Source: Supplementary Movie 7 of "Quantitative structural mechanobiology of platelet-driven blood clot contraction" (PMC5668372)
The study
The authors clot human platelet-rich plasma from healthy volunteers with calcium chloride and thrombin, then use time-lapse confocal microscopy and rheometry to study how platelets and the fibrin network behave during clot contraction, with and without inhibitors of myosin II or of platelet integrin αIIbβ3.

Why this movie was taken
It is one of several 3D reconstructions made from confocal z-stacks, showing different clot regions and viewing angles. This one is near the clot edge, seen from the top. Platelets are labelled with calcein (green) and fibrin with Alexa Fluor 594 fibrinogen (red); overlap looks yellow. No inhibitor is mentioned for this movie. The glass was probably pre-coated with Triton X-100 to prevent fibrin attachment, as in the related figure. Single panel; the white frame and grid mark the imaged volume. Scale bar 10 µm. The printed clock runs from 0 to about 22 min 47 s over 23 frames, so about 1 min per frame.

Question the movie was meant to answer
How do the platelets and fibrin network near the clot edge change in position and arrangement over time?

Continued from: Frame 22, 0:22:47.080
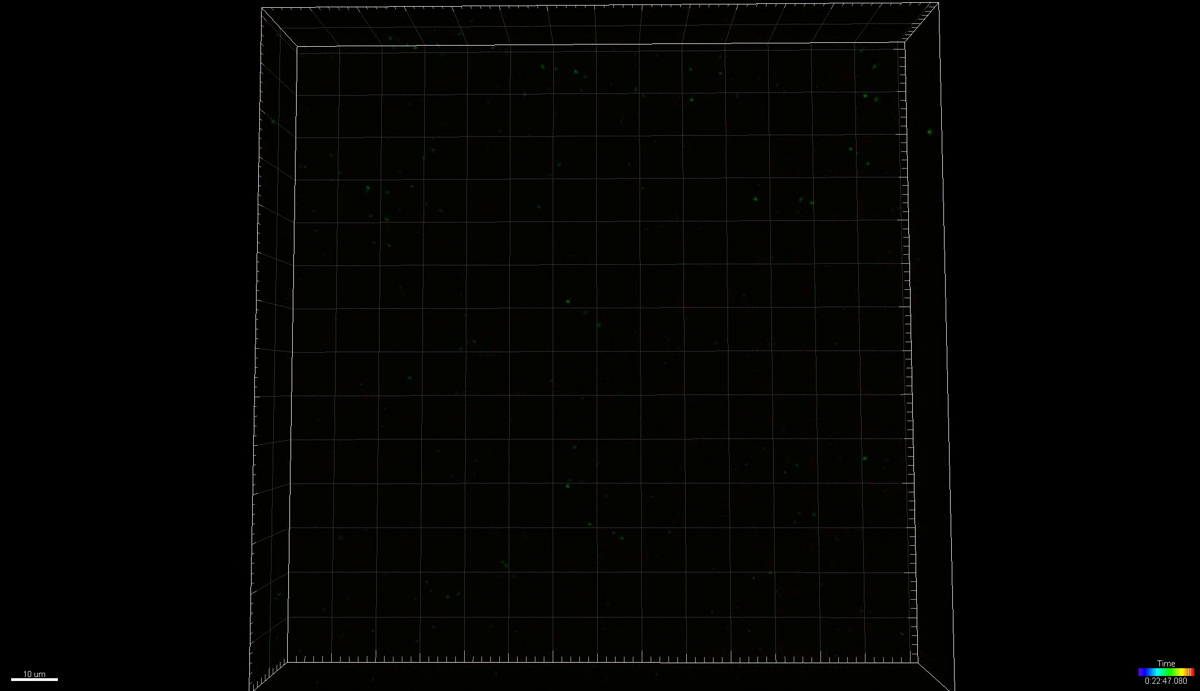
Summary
Thrombin-activated platelets sit in a fibrin network, which they are known to grip through αIIbβ3 and pull with actin–myosin II. At time zero the fibrin is already a fairly even, open mesh. By 6:30 the platelets carry more fibrin signal, aggregates are compact and fibers converge on cells, especially at one lateral margin, where fibrin brightens from the first minutes. After a first shift of about 1 µm, most platelets barely move until about 13 min, so the connected network probably resists their pull. It then yields by depth: in the matching side view (Supplementary Movie 8) upper layers slide toward the fibrin-dense margin and, until 19:32, sink, while the lowest layer stays put. Between 16:17 and 20:37 the upper of the two large central aggregates moves about 4 µm while the platelet beside it, low in the stack, hardly moves. Motion speeds up around 20:37. By 21:42 the upper layers have retracted abruptly, leaving a wedge of clot that tapers away from the dense side. At 22:47, and still at 23:52, only faint background specks remain: the clot very probably left the volume.

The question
The movie answers most of it. Near the edge, platelets gather fibrin locally while mostly holding position (0:00–13:01), then creep toward the fibrin-dense side as the clot shears and thins above a held base (13:01–20:37), before network and cells retract abruptly that way (21:42). The two large central aggregates approach from about 32 to 27 µm apart in top view, but they lie at different depths, so this mainly measures shear. Shortening within one layer is clearest at 20:37, when the uppermost layer moves more on the far side. The still lowest layer excludes stage and focus drift before the abrupt retraction. The boundary crossing the field at 21:42 is probably the clot edge retreating inward, but the pull could originate outside the field, and the empty last frames cannot show where the clot went. Two empty scans, with the same background already seen above the wedge, make a failed scan unlikely. Without an inhibitor, the movie cannot prove that platelet myosin II or αIIbβ3 drives it.

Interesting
1. Slow creep accelerates into sudden retraction, first in the upper layers on the far side. Platelets may store tension until adhesions or fibers fail. Confidence is fairly high for the sequence and low for the cause. The 21:42 wedge mixes space and time, because cells streak during the z-scan. Imaging every few seconds on adhesive and non-adhesive glass, with traction measurement and blebbistatin, would test it.

2. What looks from above like a near-margin aggregate dividing by 20:37 is two masses at different depths. One enters at the top of the volume from about 12–13 min and slides toward the patch over the other, so the cleft is a local gauge of shear. Confidence is fairly high for the geometry, and low for whether the two were ever joined above the sampled depth. Taller z-stacks with a membrane label would show this.

3. A corner aggregate becomes mottled from about 16 min and by 20:37 has lost over a quarter of its calcein signal while keeping its fibrin signal. It stays well inside the sampled depth, so leaving the scan is unlikely. Its platelets may be loosening, or losing membrane integrity and becoming procoagulant. Confidence is moderate for the loss and low for the cause. Annexin V, a calcium reporter and a second, non-leaking platelet label would test this.

